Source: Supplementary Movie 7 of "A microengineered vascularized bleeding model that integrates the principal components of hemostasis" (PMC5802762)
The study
The authors build a microfluidic channel lined with cultured human endothelial cells, open a pneumatic valve in its side to make a mechanical injury, perfuse human whole blood, and film the response at the wound.

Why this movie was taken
It looks at white blood cells in this system. Blood from a healthy donor carries a fluorescent anti-CD15 antibody, a neutrophil marker (green); no drug treatment is mentioned. The endothelial cells are present but no stain for them is described. In the paper's device layout, the vascular channel runs horizontally and the wound channel leads away from it vertically to an outlet. Single-panel confocal time lapse, about 6 frames per min, played back at 24 frames per s; a clock in seconds is printed at top left and reads 1220 s at the end. The movie opens with a title card. Shear rate, endothelial type and scale are not stated for this movie; the paper's vascular channel is 150 µm wide.

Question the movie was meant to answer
Where are labelled neutrophils found after the injury, and how do they behave over time?

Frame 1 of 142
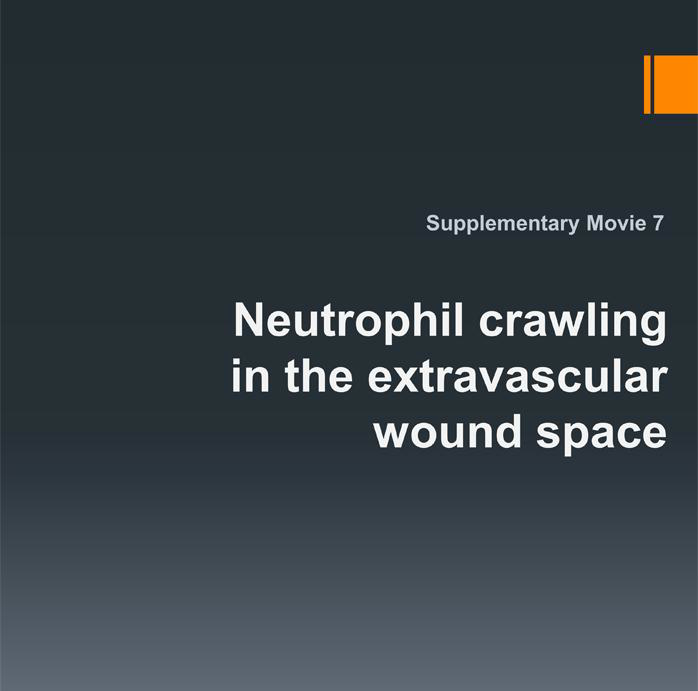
The system is a small artificial blood vessel, lined with living human endothelial cells, that can be made to bleed. While intact, endothelium keeps blood fluid: it presents an anticoagulant surface, releases nitric oxide and prostacyclin that restrain platelets, and covers the matrix beneath. Opening the side valve tears this lining and lets whole blood escape into the wound channel. From other work, exposed matrix, von Willebrand factor and tissue factor then capture platelets and drive thrombin to form fibrin, which together seal the breach.

Neutrophils arrive with the same blood. In other systems they adhere through selectins and β2 integrins, on activated endothelium or on platelets and fibrin, then polarize and crawl by actin-driven protrusion, steered by chemoattractants. Here anti-CD15 marks them, so the signal reports where these cells are, but not whether they are activated; eosinophils and some monocytes can also carry CD15. Platelets, fibrin and endothelium have no described label, so their part must be inferred.

The experiment asks whether neutrophils merely wash through or get trapped, or stay and migrate. This opening frame is only a title card, naming crawling in the extravascular wound space; it shows no cells, so the system's starting state is still unknown.

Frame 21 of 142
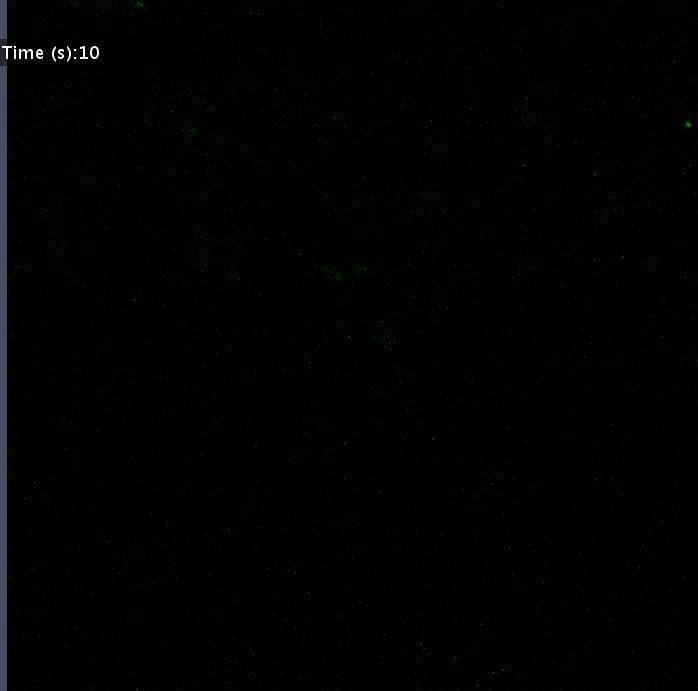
At 10 s on the movie's clock, labelled blood has probably not yet reached this stretch of vessel. CD15 signal is limited to one compact spot near one side, a weaker one at the field's edge, and a few faint, diffuse patches. The spots could be neutrophils or labelled fragments left on a surface; the patches could be cells outside the confocal plane, or weak background such as the endothelium's own fluorescence.

Fast flow alone could hide passing neutrophils, which number only a few thousand per microlitre in healthy blood, about one per thousand red cells. But blood carrying the antibody should also give a weak plasma haze that outlines the vessel, and none is visible: vessel, wound space and device wall are equally dark. The absence therefore says more about delivery than about adhesion. The clock's zero is not tied to the injury, and neither vessel wall nor clot can be seen. This gives a nearly empty baseline against which arrivals can be judged; no crawling can be read yet.

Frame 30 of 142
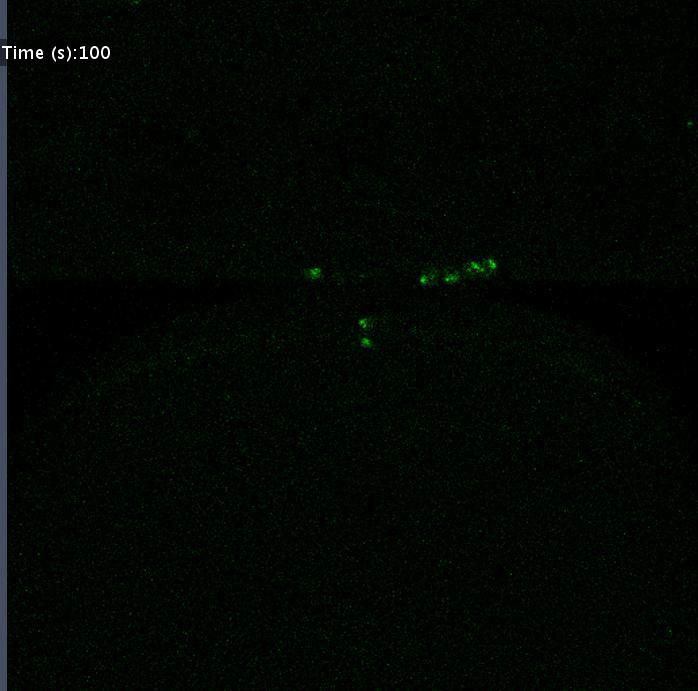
Between 90 and 100 s, labelled blood arrives, fills both vessel and wound space, and leaves neutrophils at the wound's mouth. A weak CD15 haze rises in the vessel and in a dome-shaped wound space together, with dark wedges of device wall on either side. The haze is probably unbound antibody in plasma plus defocused cells. The stationary spot at the field's edge keeps its brightness, so a change in gain does not explain it. The earlier scarcity therefore reflects blood that had not yet arrived, rather than neutrophils passing too fast to see.

At 90 s one thin streak along the vessel fits a neutrophil carried too fast to scan whole. Ten seconds later, compact, patchily labelled cells line the opening, four or five in a row and one apart, with two just inside the wound. So sudden an arrival means flow delivered them; crawling is far too slow. Their clear outlines imply slowing, probably on torn endothelium or early platelet deposits, but one frame cannot prove adhesion.

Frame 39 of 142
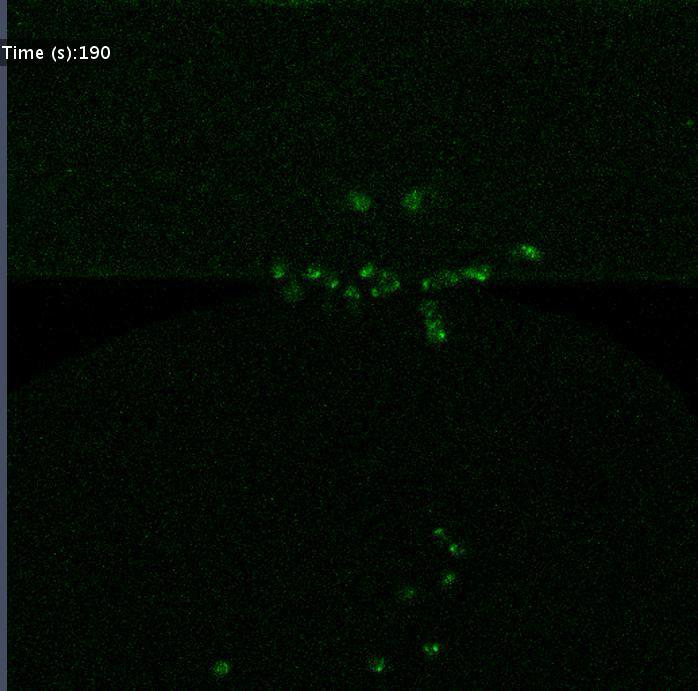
Neutrophils are now firmly held across the wound mouth, and outflow past them has probably slowed without stopping. Most of the row at the opening was in place by 130 s and barely shifts through 190 s, while streaks at 150 and 170 s show blood still racing along the vessel. This persistence supports adhesion or entrapment, most likely in an unseen, growing platelet–fibrin plug. The two cells just inside the wound at 100 s were different: they were gone by 110 s, so they had only been passing through.

At 130 s a streak and several transient cells mark outflow. From 140 s, cells deep in the wound mostly stay where they first appear and slowly accumulate. That fits gentler flow that lets cells catch, but it also shows that blood is still getting through; settling into the focal plane could add some. A short cluster hangs from the plug's inner side, and two blurred cells hold position in the lumen and brighten steadily, probably attached outside the focal plane. Flow has placed these cells; no clear crawling is visible yet.

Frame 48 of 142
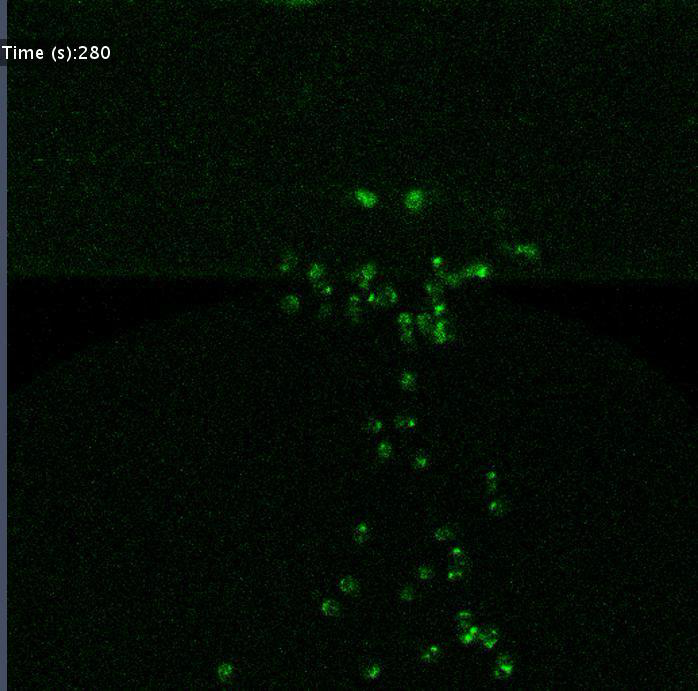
The wound still leaks, and neutrophils that get through the plug come to rest behind it. Separate CD15 cells beyond the plug rise from about seven to more than twenty. They appear several cell diameters from any earlier cell within 10 s, whereas neutrophils crawling near thrombi average about 5–7 µm, under a diameter, per minute [PMC8819951], so residual flow probably brought most of them. Settling or migration into the focal plane could add others.

Once present, they hardly move, even as newcomers arrive, so they are probably anchored to the channel floor or in clotting, fibrin-rich blood. Early additions lie mostly deep; from 230 s more stop midway and then just behind the plug, as if the flow were weakening or the clot extending inward from the mouth.

The inner cluster thickens from 230 s, perhaps marking a porous route through the plug, while streaks show the vessel still flowing. Cells are now being retained at least as fast as before 190 s, so nothing yet shows that the plug has sealed. Sustained crawling is not yet evident.

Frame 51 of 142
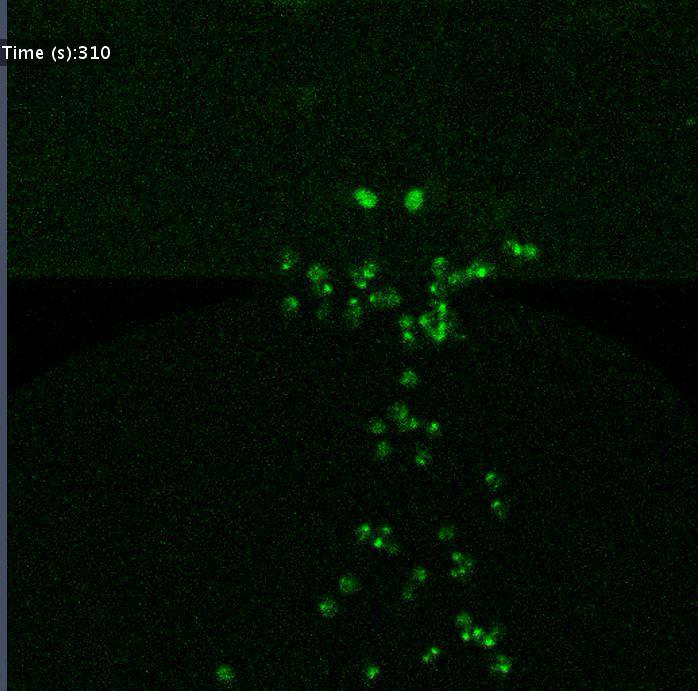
The plug still lets a little blood through, and the neutrophils behind it now tend to come to rest beside ones already held. By 290 s two cells join the midway group, and by 300 s two more lie next to a formerly lone cell deeper in. None of their neighbours has left its place, so residual flow or settling into the focal plane explains them better than crawling. They may be sharing a slow flow path, or catching on platelets and fibrin around the earlier cells; the movie cannot separate these.

Another deep cell is present only at 300 s, so not every arrival is retained. The cells at the wound mouth keep their positions. From 280 s nearly all cells and the plasma brighten together, so this is probably an imaging change rather than more CD15; the newcomers were absent, not merely dim, beforehand. CD15 patches shift within several anchored cells, which could reflect early shape change or membrane movement, but thin optical sectioning could do the same. No cell yet makes sustained progress.

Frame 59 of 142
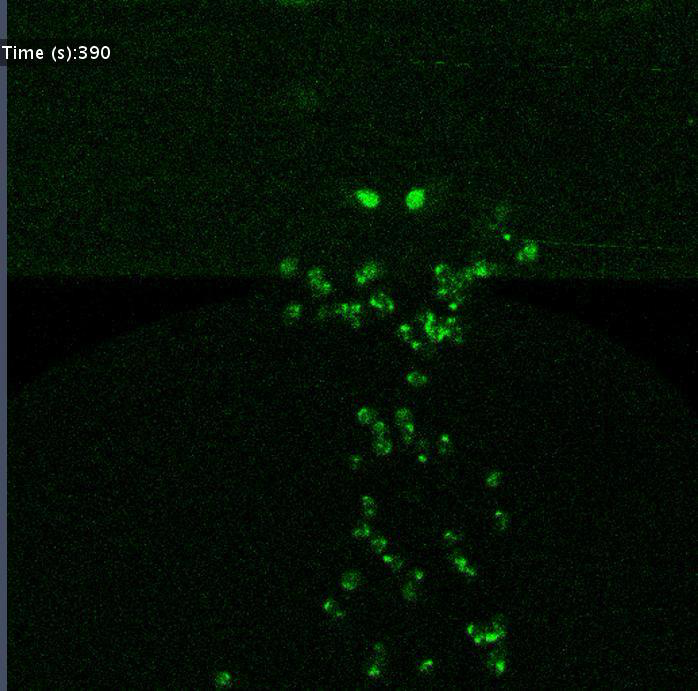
The flow delivering neutrophils into the wound appears to be failing, while cells already held begin to crawl. Three or four more cells come to rest in the midway and deeper groups by 340 s, but almost none join them through 390 s. Streaks at 390 s show blood still flowing in the vessel, so supply continues and the plug has probably become less permeable, through denser fibrin or packed cells.

The clearest movement is on the vessel side. From about 320 s a neutrophil at the plug's downstream rim reaches away from the wall into the lumen, apparently upstream, and its bright end follows from 350 s at roughly 10 µm per minute. Vessel flow would not push it that way and the adjacent cell stays put, so it probably pulls itself along endothelium or platelets by actin-driven protrusion; local clot contraction could help.

Behind the plug, one midway cell shifts by nearly a diameter over 80 s, the lone cell moves less and sideways, and other neighbours stay put, which argues against bulk drift. Several cells elongate or become lobed, and the inner cluster loosens. These are the first credible signs of motility, not yet of a shared direction.

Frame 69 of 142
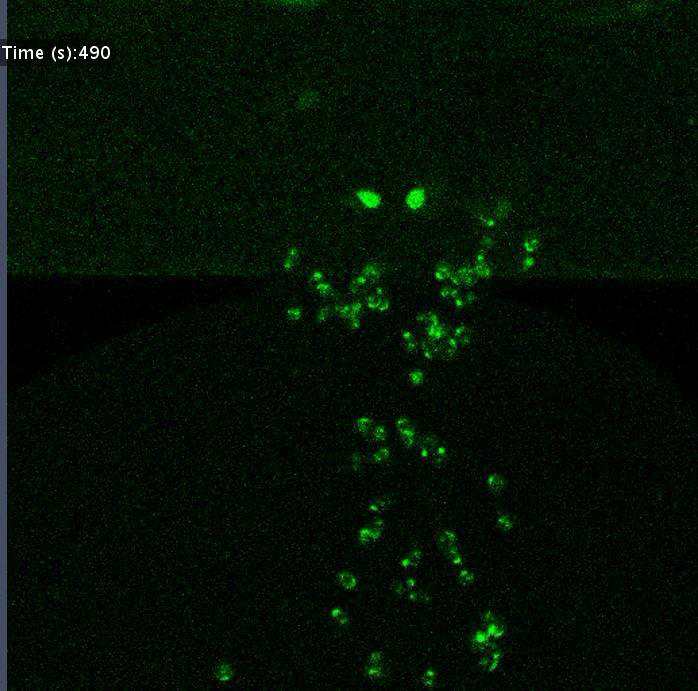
Neutrophils now move under their own power on both sides of the plug. In the deeper wound group, one elongated cell glides steadily sideways by about a diameter between 390 and 490 s, while its former neighbour edges back toward the plug. Neither leakage nor clot shrinkage easily carries adjacent cells apart like this, so actin-driven crawling on the channel floor or fibrin is the best explanation. Several midway cells instead slip about half a diameter deeper together, a motion that residual flow or clot deformation could also produce.

On the vessel side, the neutrophil that left the downstream rim keeps going, covering about 20 µm since 350 s and nearing a faint, stationary lumen cell. From 440 s another extension grows from the plug edge toward the same place.

No clear newcomers settle behind the plug, so it still blocks cell entry. Within it, the inner cluster keeps loosening, and a cell at the vessel edge stretches into two lobes or reveals a second cell. The deepest cells gather more tightly, perhaps through mutual adhesion or local signals. Behind the plug, with no shared heading, this resembles random motility more than chemotaxis so far.

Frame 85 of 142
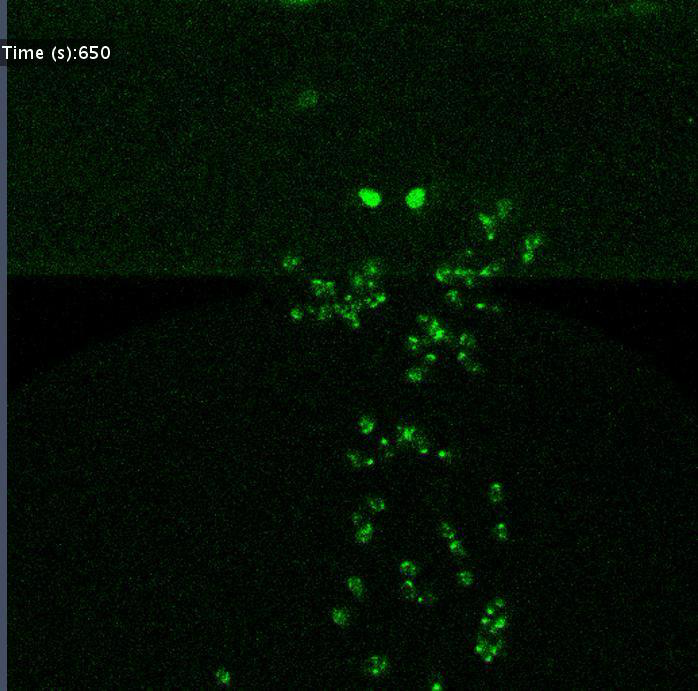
Neutrophils are dispersing from the clumps in which flow left them, and some gather anew in the lumen. By 650 s several cells have peeled away from the inner cluster's dense core, and one cell within the plug's downstream-side edge has slid sideways toward the device wall by one to two diameters, a speed compatible with crawling. On the vessel side, a second neutrophil follows its extension off the plug edge at about 7 µm per minute and joins the first by about 620 s. They started at different points along the rim yet end together beside the faint stationary cell, which may mean a local attractant or simply a better foothold.

Behind the plug, shifts still differ in direction: one midway cell moves sideways, while a deeper pair slips farther away. The deepest cluster opens into a looser column, so its earlier tightening was temporary.

Several cells carry CD15 in a bright spot beside a dimmer extension, perhaps because bound antibody gathers at the rear of a polarized cell. Two lumen cells stay fixed and are now near the display's maximum, so their even look is unreliable; they might be damaged or have bound more antibody. A streak at 600 s confirms vessel flow, yet no clear newcomers settle behind the plug.

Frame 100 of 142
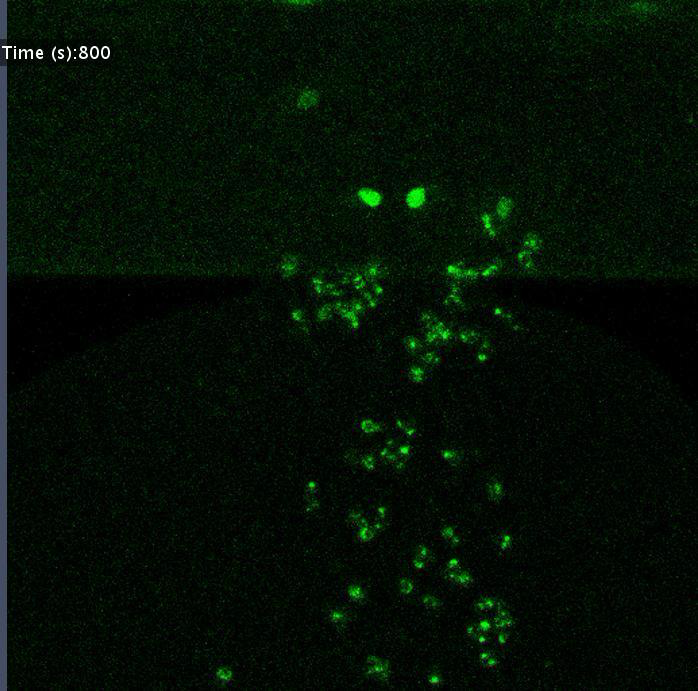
The neutrophils keep crawling slowly and independently behind the plug. Two deep neighbours pass in opposite directions between 650 and 800 s, one about a diameter toward the plug and sideways, the other nearly a diameter deeper, leaving its former partner almost in place. A shared current or clot contraction cannot easily do this, so each cell probably pulls itself along through actin-driven protrusion and local adhesion.

The cell at the plug's downstream edge advances almost another diameter toward the device wall, with its dim extension leading and its CD15-rich spot trailing. A second cell, on the plug's deep side, travels more than a diameter the same way. The leading extension supports the earlier guess that bound antibody gathers at the rear of polarized cells.

One similarly lopsided cell appears in an empty area between 700 and 710 s, then swings its extension from sideways to deeper while its bright end stays put. It arrives complete within 10 s, too abruptly for crawling to explain easily, so a brief residual leak is the likelier source. The deepest group spreads wider, while the lumen cells and the plug's upstream half mostly hold still. Motility is now convincing, but a common target behind the plug is not.

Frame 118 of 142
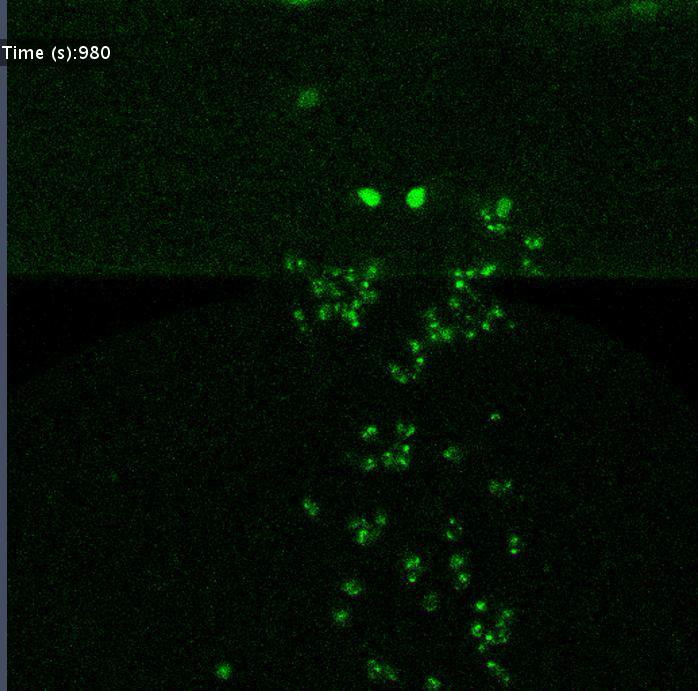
Neutrophils continue to crawl locally, and one now shows how a cell moves itself forward. The isolated lopsided cell keeps its dim extension pointing deeper until about 860 s, while its CD15-rich end closes up behind it by about a diameter and the cell becomes compact. This fits a polarized cell that anchors its front and pulls in its rear by actomyosin contraction, and strengthens the idea that bound antibody gathers at the rear.

Headings still differ, and one cell changes its own. In the plug's downstream half, the cell that had been moving sideways along the deep side turns and moves more than a diameter back toward the vessel, mostly by 890 s, while the cell at the plug's deep tip stretches and slides sideways. The earlier wall-directed crawler has stalled, so motion is intermittent. Most midway cells reshape without travelling. In the lumen, the two crawlers stay beside the stationary cell, which keeps brightening.

Vessel flow continues, seen as streaks at 830 and 920 s, yet only one small CD15 spot appears behind the plug, at about 880 s, and stays. It may be a fragment or a cell entering focus, so the plug still largely excludes newcomers.

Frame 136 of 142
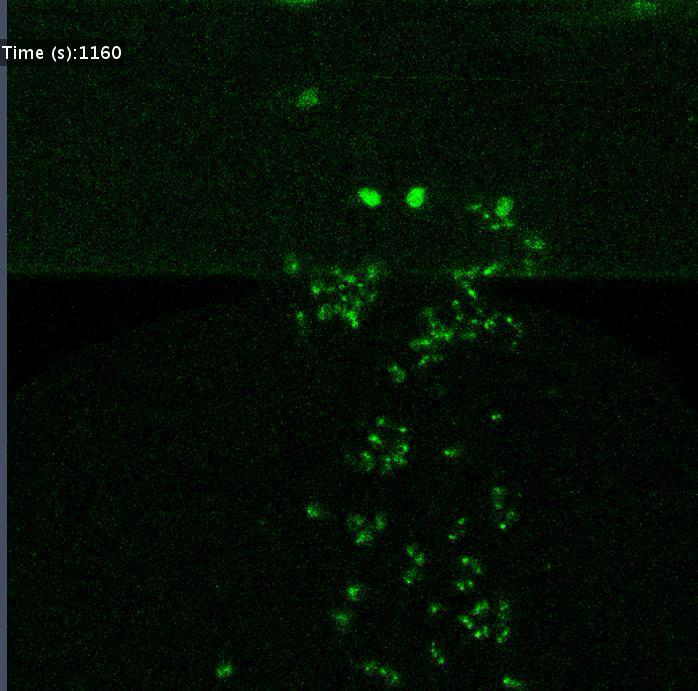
The neutrophils remain motile more than 15 minutes into the recording, and two deep cells now make the clearest net progress toward the plug. One moves more than a diameter between 980 and 1160 s and comes to rest beside an elongating neighbour; another, deeper still, covers about one and a half diameters. Their gradual advance runs against any outward leak, and a contracting clot should have drawn their stationary neighbours along too, so actin-driven crawling is the best explanation. A nearby deep cell meanwhile slides sideways and deeper, so two plugward tracks may be chance rather than chemotaxis.

Contacts keep forming and breaking: two touching deep cells separate by 1040 s, while the midway group draws closer together, perhaps by adhesion or local clot contraction. At the plug's downstream side, some cells stretch and shift sideways, but most of the upstream half holds still. In the lumen, part of the group beside the stationary cell extends away again.

The small spot from about 880 s has not moved, consistent with a fragment or immobile cell. Vessel flow continues, with a streak at 1160 s, yet no clear newcomers settle behind the plug.

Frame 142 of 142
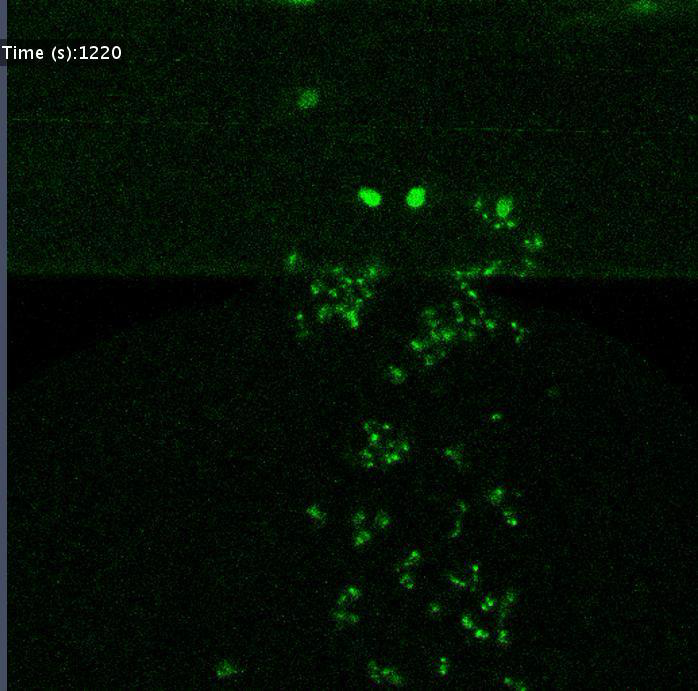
Twenty minutes into the recording, the held neutrophils are still actively reshaping, though most travel little in this last minute. Behind the plug, one deep cell draws out between 1180 and 1210 s into a thin strand about three times longer than wide. Its rounder neighbours keep their places, so actin-driven stretching, perhaps squeezing through fibrin, explains this better than leakage. The adjacent pair remodels into an arc and then a V, probably by extending along each other, and a lone cell beside the midway group sends a dim extension deeper. The deepest of the two cells that had advanced toward the plug rounds up and slips partly back, so its heading did not last. The plug and lumen cells mostly hold still; streaks from 1170 to 1220 s confirm vessel flow without clear newcomers.

Overall, flow placed neutrophils in three sites: the lumen near the opening, the plug and the wound space behind it. As entry failed, some began slow, intermittent, individual crawling. Behind the plug their mixed headings give no evidence of chemotaxis; two that crawled into the lumen met beside one stationary cell, too few to establish attraction. CD15 cannot show whether any of them help seal the wound.

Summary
Endothelium keeps blood fluid; tearing it lets blood escape and, from other work, triggers platelet and fibrin plugging. Neither is labelled here, so the plug is inferred from where anti-CD15-marked neutrophils stop. Vessel and wound were dark until labelled blood arrived at 90–100 s, when flow brought neutrophils abruptly to the wound mouth; most of the row present by 130 s held through 190 s. Leakage continued: cells behind the mouth rose from about seven at 190 s to about thirty by 340 s, as residual flow probably carried them through. After that only one cell (710 s) and one small spot (880 s) clearly joined them, although streaks showed the vessel still flowing, so the plug had probably become less permeable to cells. Crawling first showed between 320 and 390 s, most clearly in a neutrophil leaving the plug's downstream rim for the lumen. From about 400 to 1220 s some cells crawled slowly, intermittently and in different directions, probably by actin-driven protrusion, while most shifted less than half a diameter in any two or three minutes.

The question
The movie answers this partly. Location is clear within the imaged plane: labelled neutrophils are held at the wound mouth, in the wound space behind it, and in smaller numbers in the lumen near the opening (190 s, frame 39; 390 s, frame 59). Behaviour is fairly clear: delivery by flow and arrest come first, then individual crawling, best supported by neighbours taking opposite paths between 650 and 800 s (frames 85–100), by the lumen-side crawlers at about 7–10 µm per minute (frames 52–82), and by stretched cells near 1220 s (frame 142). Those speeds are close to the 5–7 µm per minute average reported for granulocytes around thrombi [PMC8819951]. Behind the plug headings are mixed, so chemotaxis is not shown, although healthy neutrophils moved toward thrombi in another flow chamber [PMC11552338]. The movie cannot show what the cells adhere to, whether they cross endothelium, or whether they affect sealing; CD15 is also not strictly neutrophil-specific.

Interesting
1. Two fixed lumen cells brighten steadily from 130 s until they near the display's maximum by about 400 s, and two more brighten more slowly to the end. Part of the rise is a field-wide brightening at 280–310 s, but a fixed cell in the wound shows only that step. The lumen cells may have lost membrane integrity and admitted antibody, come into focus, or kept binding label from flowing plasma. The selective rise is secure; its cause is not. An impermeant DNA dye, with z-stacks, would test this.

2. Crawling cells often carry a CD15-rich spot opposite a dim, leading extension. Antibody-bound CD15 may collect at the rear, and crosslinking might itself alter behaviour. Confidence is moderate, because thin sections can mimic polarity. Fab fragments and an actin or uropod marker would test this.

3. Two neutrophils leave different points of the downstream rim and end beside the same stationary, brightening lumen cell between about 320 and 620 s. In zebrafish wounds, swarms form around one pioneer neutrophil [PMC8298094]; a small version is possible, but two cells could also share a foothold by chance. One of them set off within about a minute of becoming distinct at the rim, whereas cells behind the plug waited several minutes, so the delay before crawling may depend on place. Repeats with platelet and fibrin labels, 3D tracking and leukotriene B4 blockade would test this.

